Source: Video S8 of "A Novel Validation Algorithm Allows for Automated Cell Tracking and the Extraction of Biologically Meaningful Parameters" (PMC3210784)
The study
The authors develop a way to check automatically the output of cell-tracking software on label-free time-lapse movies, and use tracking to measure properties of cell cultures.

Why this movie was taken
It is one of ten movies (position 4 of 10) filmed at different, manually chosen places in a single culture dish, to test how reproducible the measurements are. The cells are adult stem cells from the exocrine pancreas of the rat, passage 31, in serum-containing medium at 37°C and 5% CO2. No treatment is described. There is one greyscale panel and no stain or fluorescent marker; brightness reflects optical contrast only. The paper's general setup is a 4x phase-contrast objective, but the contrast mode of this movie is not stated. The dish was observed for about three days; the movie has 428 frames, with no printed clock or scale bar. The frame interval is not stated for this data set (10 or 15 min in the others). Original images were 1.6 µm per pixel; the movie appears to be resized.

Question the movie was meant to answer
How do the number, size and coverage of the cells behave over time at this position, and how does it compare with other positions in the same dish?

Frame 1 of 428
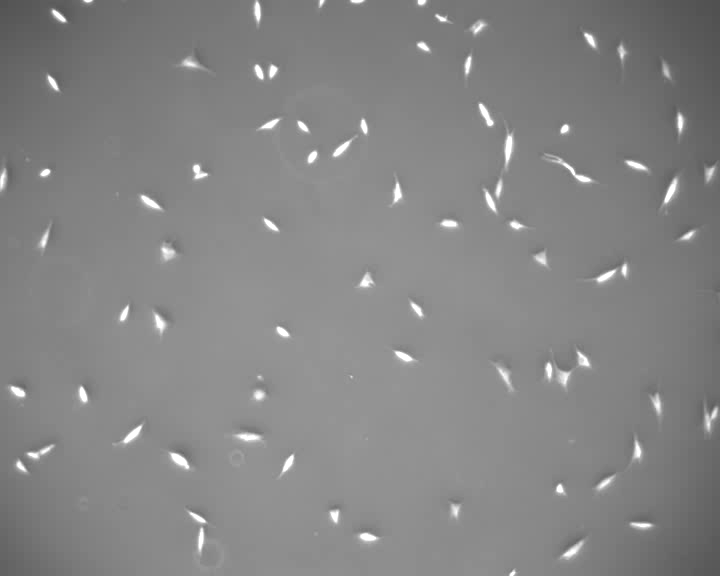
These rat pancreatic stem cells grow as an adherent monolayer, each cell gripping the dish through adhesions and using its actin cytoskeleton to push out protrusions, pull in its rear and crawl. Such cells are typically fibroblast-like: they flatten and migrate between divisions, round up for mitosis, then respread as two daughters. Serum supplies mitogens and attachment factors, so with no treatment, cell number here should reflect division against death and traffic across the field edges. The experiment asks how number, cell size and coverage develop together, and whether this spot represents the dish.

The population is now sparse and far from confluent: roughly 80 cells occupy only a few percent of the surface, so space limits almost none of them. Most have attached and polarised into short spindles, while some are triangular or drawn into long processes, including one with a forked extension. Their compact, very bright bodies suggest thick, incompletely spread cells, probably not long after seeding, although optical contrast exaggerates this. A few are small and round; one frame cannot separate mitosis from poor attachment or dying. Close pairs may be recent sisters or chance neighbours, and a few cells touch through thin processes.

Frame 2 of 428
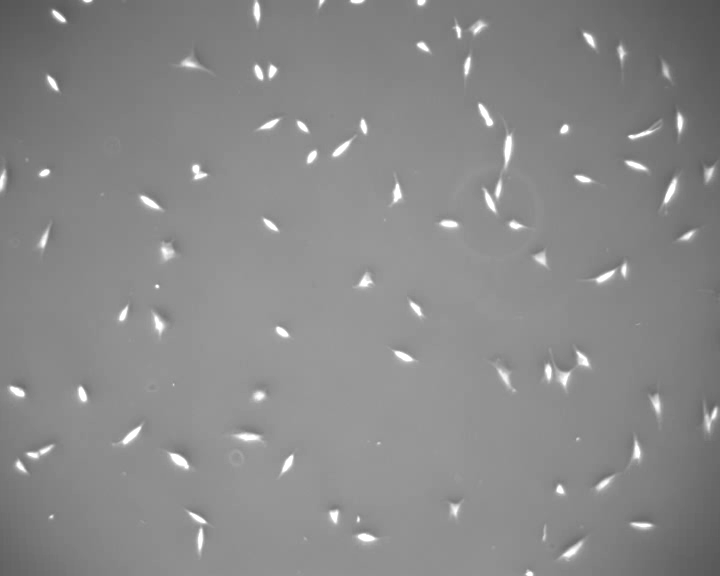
The attached cells hold their positions, as expected over one short interval. Adhesions must assemble and release before a spindle cell can advance, so bodies shift by only a small fraction of a cell length, and some of that shift is shared by the whole field. The clearest activity is at the margins: a few angular cells slightly reshape their thin processes, probably through local actin turnover. No round cell visibly splits or spreads, and the close pairs stay close, so number and coverage are essentially unchanged.

One earlier reading needs correcting: the forked "extension" was not part of a cell, because it has travelled several cell lengths and turned while the spindle cell beside it stayed in place, now with only a short, fine tail. It is probably a drifting fibre or fragment. Near the upper edge, another small elongated object has shifted and reoriented, so it may be loosely attached or floating. Such objects could inflate cell counts and apparent migration speed.

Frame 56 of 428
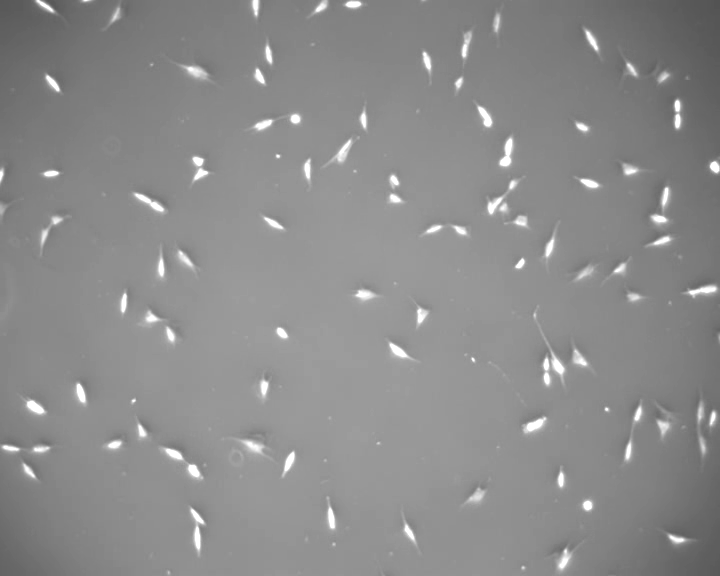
The population is now growing by division: over roughly 9 to 13 hours, if frames are 10 or 15 min apart, it has risen from about 80 to just under 100 cells. A flattened, angular cell on the left rounded up, split and respread as two spindles, and at least four others gave pairs, including the cell between the upper centre and the middle of the field. Rounding probably reflects disassembly of adhesions and tension in the mitotic cortex. Two bright spheres may be entering mitosis, although dying cells look similar. Coverage stays low.

Motility varies widely. One broad cell crawled away from a thin, beaded thread, probably a retraction fibre, while its neighbour lengthened a process with a swollen tip. Several spindles barely moved. Sisters often remain close, so local clusters are partly lineages.

Because many cells are still compact after these hours, recent seeding no longer explains their shape well.

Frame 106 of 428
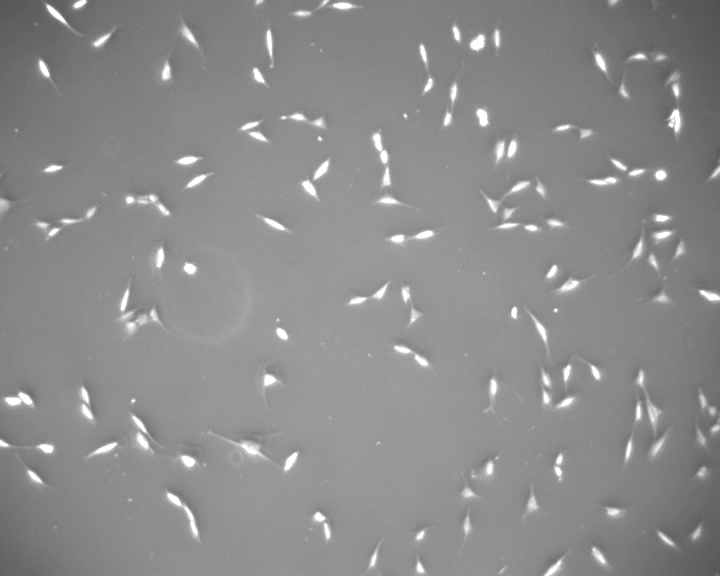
The culture is in clear expansion: the field now holds roughly 140 cells, up from just under 100, and repeated visible divisions account for much of the gain, although cells crossing the edges also contribute. Both bright spheres flagged earlier divided, so they were mitotic rather than dying. Near the centre, a spindle rounded up, split and respread as the adjacent pair now seen, all within about 17 frames, a small part of the interval. Rounding is therefore brief, and few cells are caught in it at once.

Many daughters remain side by side, making the right half crowded with small families while the middle and lower left stay open. Coverage is still low, so contact inhibition probably restrains few cells.

The cell with the swollen-tipped process rounded within about two frames while that process thinned and broke into beads, then divided. One daughter respread up along the remnant as a spindle and the other settled on the opposite side. In other cells, daughters respread along retraction fibres that remember the mother's shape (PMC7614879), and the same is probable here. By contrast, a compact cell left of centre neither moved nor divided; it may be quiescent or poorly attached.

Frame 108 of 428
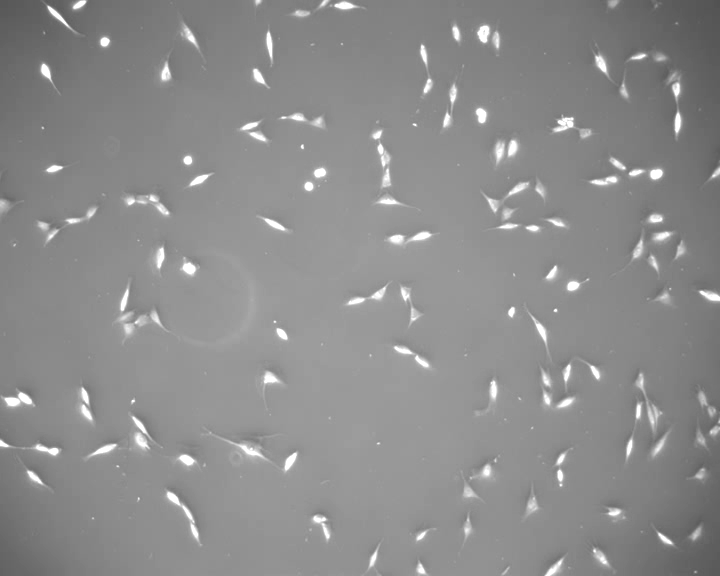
Several cells are probably entering mitosis within the same short window. Two adjacent spindles above the centre both became smooth, bright spheres within one frame. Their matching timing suggests they are sisters still in step from their last division, though neighbours could coincide by chance. A spindle to their left first shortened, keeping a small tail, then rounded; another near the upper left went from spindle to sphere in a single frame. On the right, a spread cell drew into a ball but kept a thin tether, probably a retraction fibre still anchored to the dish. Weakened adhesions and a contracting cortex would explain such rapid rounding, but none of these cells has divided yet, so death is not excluded. An older sphere on the right is becoming slightly oval, perhaps starting to elongate for division.

An irregular bright clump left one spindle intact and came to lie over another, so it is probably drifting debris that could corrupt tracking. Cell number is essentially unchanged.

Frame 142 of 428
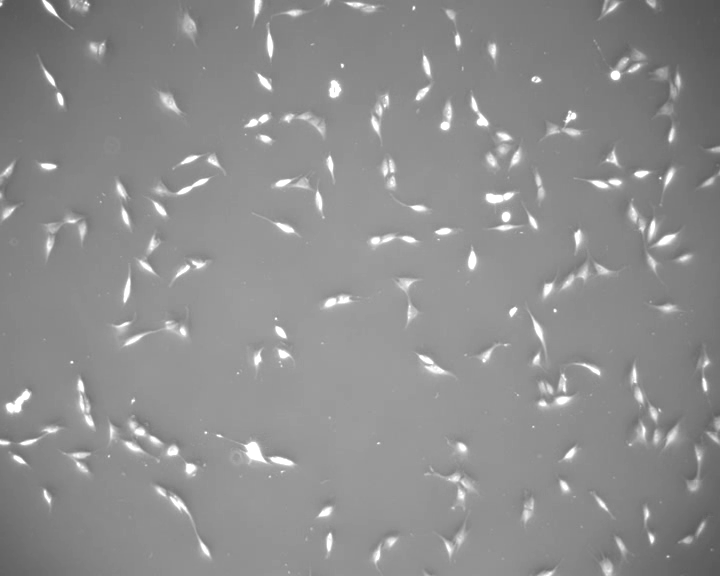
The mitotic wave has completed: the adjacent spheres above the centre each divided, giving a family of four that respread as spindles, and the spindle to their left and the tethered cell on the right also became pairs. These rounded cells were therefore mitotic rather than dying. The tethered ball was already two spread cells within six frames, so cytokinesis and respreading are fast compared with the cell cycle.

New divisions keep replacing them. In the right-centre cluster, one sphere became a pair within about five frames, and an elongated bright body and a sphere now lie close together. At the left edge, two neighbours rounded together and are now a lobed group, again suggesting sisters still in step.

The large branched cell below centre pulled its body into a bright mass while keeping a thin, beaded process; this may be retraction or early mitosis. The compact cell left of centre remains undivided. The population is now roughly 190, more than double the start, yet open surface still dominates, so crowding probably limits few cells.

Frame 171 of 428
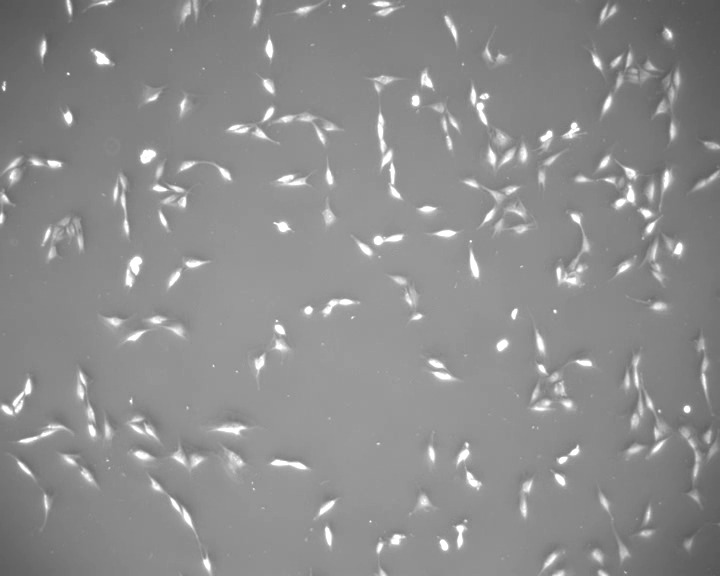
The culture is still expanding through repeated division, to roughly 240 cells. The large branched cell below centre was entering mitosis, not merely retracting: it balled up and by ten frames had given two cells, now flattened and moving apart. The bright body and sphere in the right-centre cluster had respread within five frames, and the lobed left-edge group now shows separate compact spindles. Two flat cells at the upper left also rounded and split; one sister pair has moved apart while the other stays close.

Division is thus building families into colonies. At the left, an open arch of cells became a tight patch after members rounded and divided; the right-centre family now forms a flattened network with touching processes, probably held by slow dispersal and perhaps cell–cell adhesion. Local crowding coexists with large empty areas, so this position is becoming patchier rather than evenly covered.

New spheres and bright ovals are probably the next mitoses, but their fate is not yet visible. A large, lobed bright body moved leftward through the upper-left cells over about 17 frames without spreading, so it is probably a loose cluster of detached cells or debris. The irregular clump that landed on a spindle on the right stayed at that spot throughout, so it is now stuck to the culture rather than drifting.

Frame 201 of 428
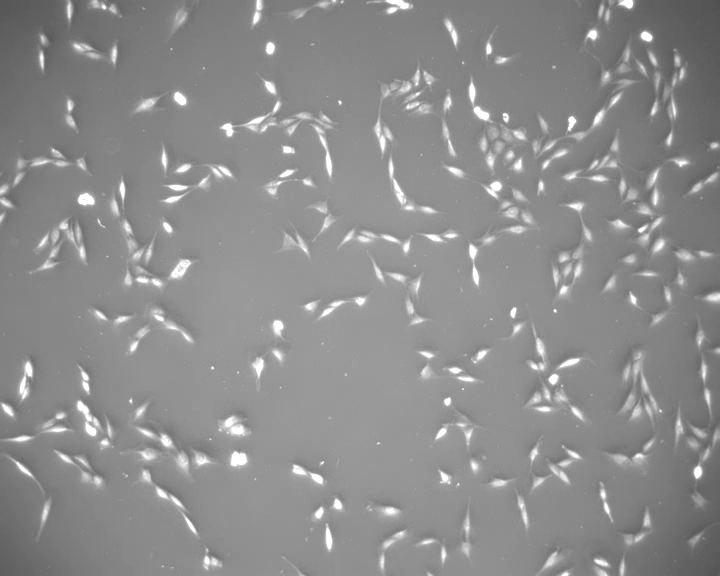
The culture keeps expanding, to roughly 325 cells, as division fills in families and neighbouring families begin to link up. Right of the centre, two adjacent spindles divided in turn, each becoming a pair within about five frames, and their daughters respread into an end-to-end chain that now reaches the right-centre network. The isolated bright oval to the lower right also divided, but its daughters crawled apart, so sisters need not stay together.

In the upper right-centre family, several cells rounded and respread as a tight patch of smaller polygonal cells, probably because neighbours limit spreading locally and perhaps adhere. Two flattened cells at the lower left have just become bright, lobed bodies, consistent with division in progress.

A spindle left of the centre that had not divided since the start rounded, split within about five frames and flattened into a pair, so it was slow-cycling rather than permanently quiescent; the compact oval below it is still undivided. A few small, bright bodies persisted without dividing, far longer than the mitoses seen here, so they may be dying or loosely attached. The middle remains open, so crowding is still local.

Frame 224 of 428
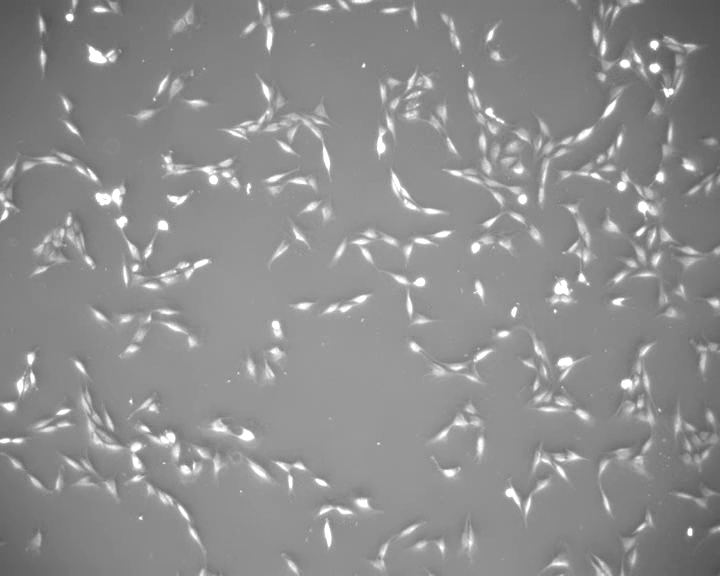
The culture is still expanding, to roughly 375 cells, and sister cells often divide almost together. In the tight family at the left, several cells rounded at once and within about seven frames respread as a denser patch of small polygonal cells. The two lobed bodies at the lower left respread as flat cells within four frames, confirming division. At the upper left, the bright oval and its neighbour both divided, and their four daughters moved apart.

In the elongated right-centre colony, cells near its lower end first thickened, then became a beaded row of bright bodies, and now form a compact clump beside still-spread cells. Near-synchronous mitosis is likely, but local contraction or detachment could contribute until respreading is seen.

New spheres are concentrated at the upper right, so crowded cells are probably still cycling. Division and movement have joined the lower-left colony to cells near the lower centre, while the middle stays open. Two small, persistent bright bodies remain undivided, favouring dying or loosely attached cells.

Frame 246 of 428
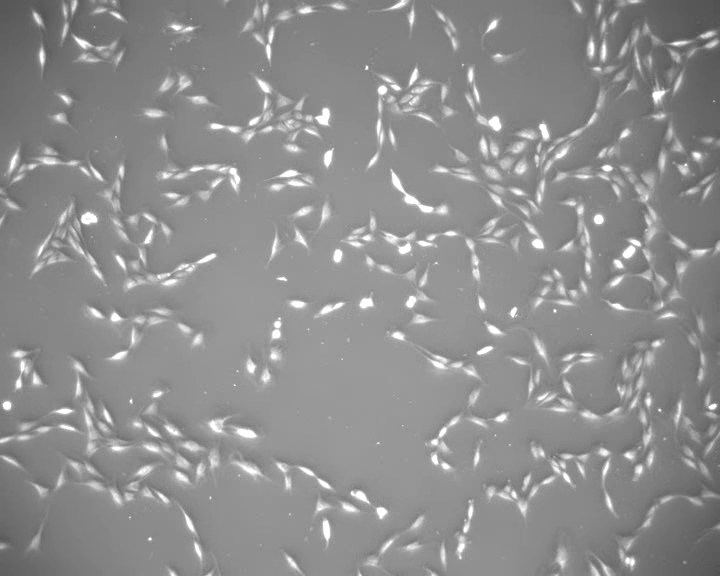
Division is still driving expansion, now to roughly 460 cells, and the earlier uncertainty about the right-centre clump is resolved: its cells respread within about seven frames as a small polygonal patch, so they were in near-synchronous mitosis rather than detaching. The spheres at the upper right and the bright mass at the upper left also gave spread cells within a few frames.

Mitosis passes through families in pulses. In the lower right, two adjacent spheres respread, then several neighbours rounded and became a row of small spindles, suggesting related cells with similar but imperfectly matched cycles. Other daughters lined up end to end, extending a chain downward from the right-centre network, while two lower-right colonies joined through a curved line of cells. Contact guidance or adhesion could favour such strands, which span gaps without filling them.

The lobed body that earlier moved in from the upper left now sits above the left family and has gone this whole interval without respreading, so it is probably dying or loosely attached. New spheres appear even in crowded colonies, so contact has not visibly stopped cycling; the middle remains open.

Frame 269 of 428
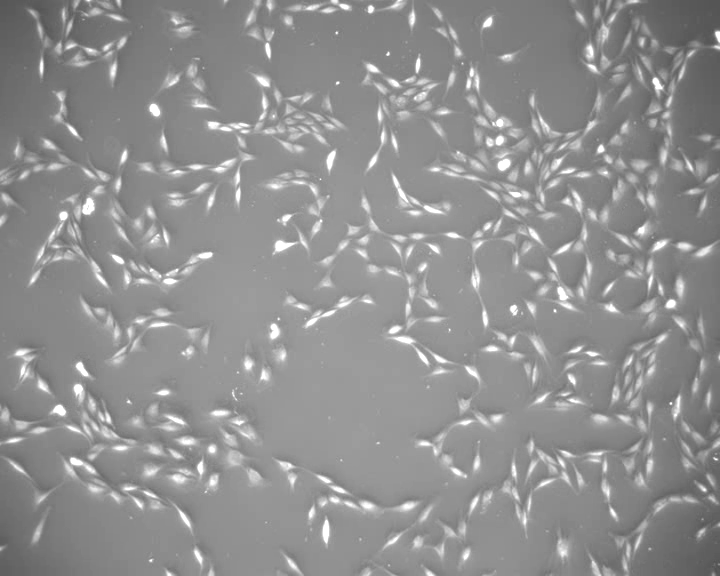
Division keeps expanding the culture, to roughly 550 cells, and crowded cells are still cycling. In the right-centre family, broad polygonal cells rounded one after another, with several spheres present together about eight frames in, then gave pairs and mostly respread as narrower, closely packed spindles. Three or four spheres sit there now, so this family's mitotic pulse has no sharp end. The narrower daughters suggest that neighbours are limiting each cell's area while division continues; contact inhibition, if present, is not yet visible here.

At the lower-left colony's inner end, two cells rounded, divided and flattened within about eleven frames. Below the open middle, a chain has lengthened to meet cells on the right, probably by division plus crawling. On the right, the strands form a mesh with cell-free gaps, so coverage grows by joining colonies more than by filling the large central space.

The bright body above the left family has now lasted over forty frames without respreading, further favouring a dying or loosely attached cell.

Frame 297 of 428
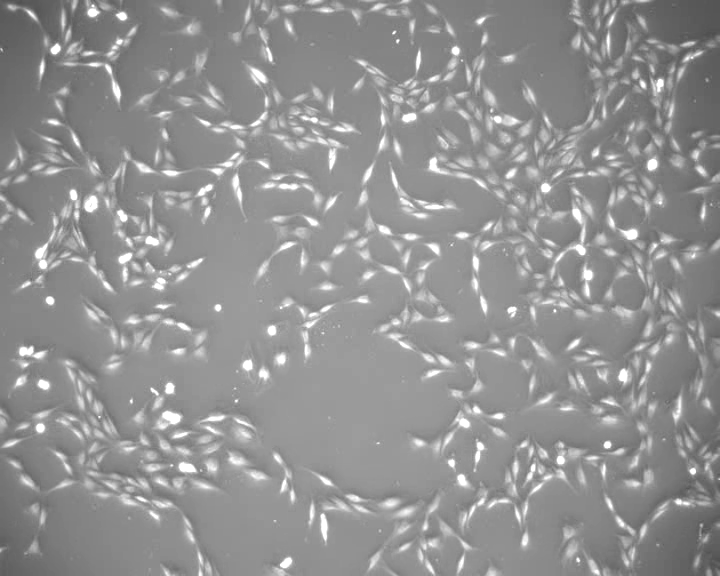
The culture keeps expanding, to roughly 680 cells, with mitosis passing between families. The right-centre family's spheres have mostly respread within about nine frames, and the patch now consists of flatter, polygonal cells with little rounding in its interior. This lull probably means its members have just divided; contact inhibition is possible but untested.

Rounding has moved to neighbours: along the strands beside this patch, three or four spheres resolved within about five frames while others formed. In the left and lower-left colonies, several cells are rounded together or lie as bright pairs. Cells still ring the rounded gaps of the right-hand mesh, where tension along joined cells probably smooths the edges.

One correction: a small sphere counted in the right-centre mitotic pulse has persisted all 28 frames, so it is probably a dying or loosely attached cell. Another small round body, in the open space between the left family and the middle, has drifted slowly toward that family for at least sixteen frames without spreading, so it is probably detached or barely attached. Losses remain few beside divisions, and the large middle gap remains.

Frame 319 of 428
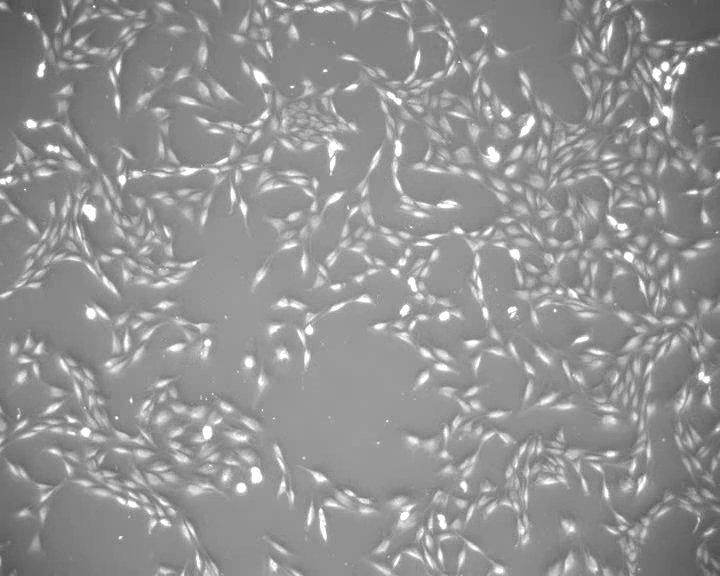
The culture keeps expanding by division, to roughly 800 cells, and in the right-hand mesh new cells are now closing gaps. Two rounded holes bordering the dense right-centre patch have narrowed as cells spread in from their rims, so coverage there grows by infilling as well as by joining colonies. The large central space remains largely open, probably because few cells border it and most keep aligned with their strands.

Mitotic pulses still run through families. The upper-centre family showed several spheres about seven frames in, then respread within about four frames as a tight polygonal patch. The left family's spheres became packed, parallel spindles. A tight group of spheres has just appeared at the upper right, and others at the right-centre patch's upper edge, so its lull was not lasting arrest.

The bright body above the left family still has not respread. The small round body in the open space beside that family drifted on until it lodged against attached cells, which fits a floating or barely attached cell.

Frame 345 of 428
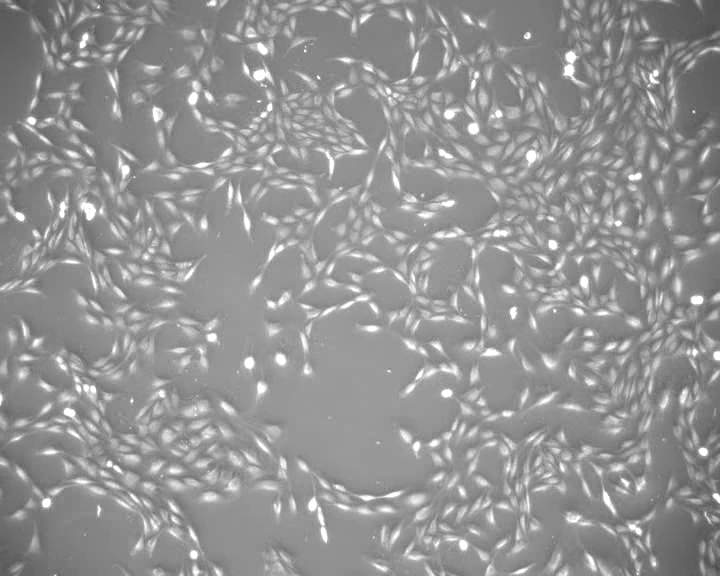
The culture keeps expanding, to roughly 950 cells, and the right-hand mesh is becoming a locally near-confluent sheet. Several of its gaps have narrowed or filled as daughters spread into them. Division continues inside this sheet: a cluster of spheres at its left edge appeared midway and resolved within about four frames. Number has roughly doubled over the last 100 frames, so crowding has not obviously slowed growth, although cells in the dense patch are narrower.

The upper-right spheres mostly respread as narrow spindles, leaving one irregular bright body that may be a dying cell or debris. The lower-left family's spheres also resolved, giving a denser polygonal patch. Cells along the central space's lower rim now form a smooth, continuous arc, probably aligned by contact and tension, while the space itself stays open.

Two bright bodies bordering that space have not divided over this interval. Fine threads and thin skirts spread around them, and one turned irregular for a time, so they are probably the raised centres of thinly spread cells rather than mitotic spheres, although dying is not excluded. The bright body above the left family also persists.

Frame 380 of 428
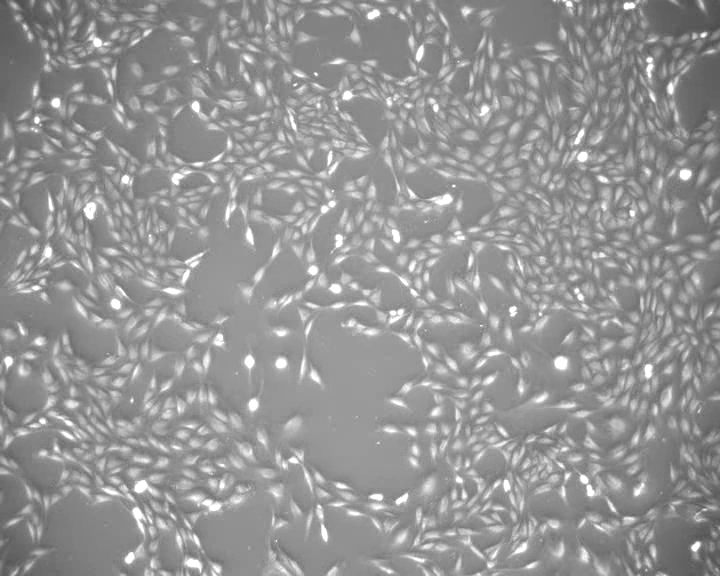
The culture is still expanding by division, to roughly 1,200 cells, and the right-hand mesh now forms a largely continuous sheet of small, closely packed cells. Near the right edge, about twelve frames in, neighbouring cells rounded together and exposed bare surface between them. A cluster of four or so spheres just inside followed by eighteen frames, and most had respread within another five to eleven, covering the surface again. Rounding therefore lowers coverage briefly just before cell number rises, while crowding has not stopped division. Few spheres remain inside the sheet, but earlier lulls did not prove to be arrest.

The lower-left colony has also become denser, yet the central space and several rounded gaps stay open, perhaps because aligned, tense rim cells seldom advance across them.

The two bright bodies beside that space are still undivided; one dimmed and then brightened again. A larger one to the right formed differently from a mitotic sphere: the body of a spread cell became round and bright over about twenty to thirty frames, not one or two, and a thin, lined zone without other cell bodies surrounds it. All three are probably the domed centres of large, flat cells that are not cycling, with dying as the alternative.

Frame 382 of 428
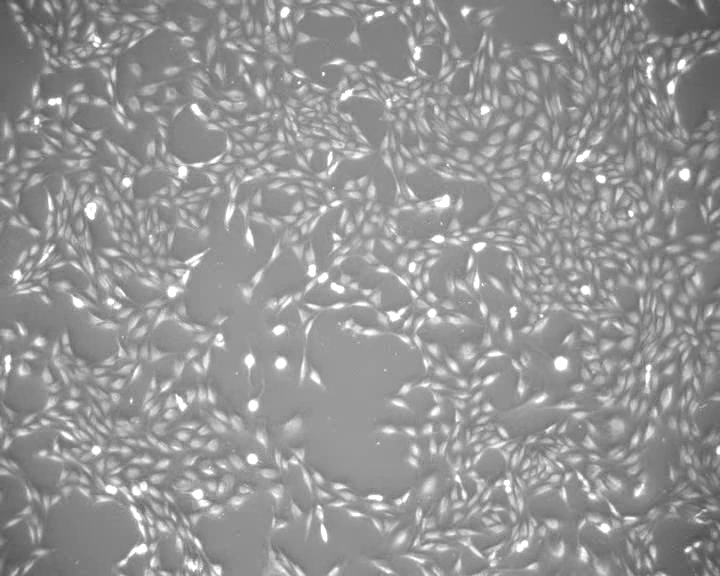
Mitosis is running through many parts of the culture at once, and these frames show its fast core. On the rim of the upper central gap, one cell goes from oval to sphere to two touching lobes in successive frames. In the lower-left colony, a sphere pinches and becomes two bright bodies, while a spindle beside it rounds and is already elongating one frame later. Cortical actomyosin tension probably drives the rounding, and a contractile ring the pinching.

Spheres near the left edge and upper left also become lobed, and several spindles have newly rounded. Two of these lie inside the dense right-hand sheet, so its recent lull was again not arrest. The daughters have not respread yet, so coverage barely changes.

The long-lived bright bodies beside the central space and to its right stay undivided while true mitoses complete around them. One beside the space seems joined to a lower one by a thin, curved strand; if these are thinly spread cells, the strand is more likely a process or cell edge than a retraction fibre.

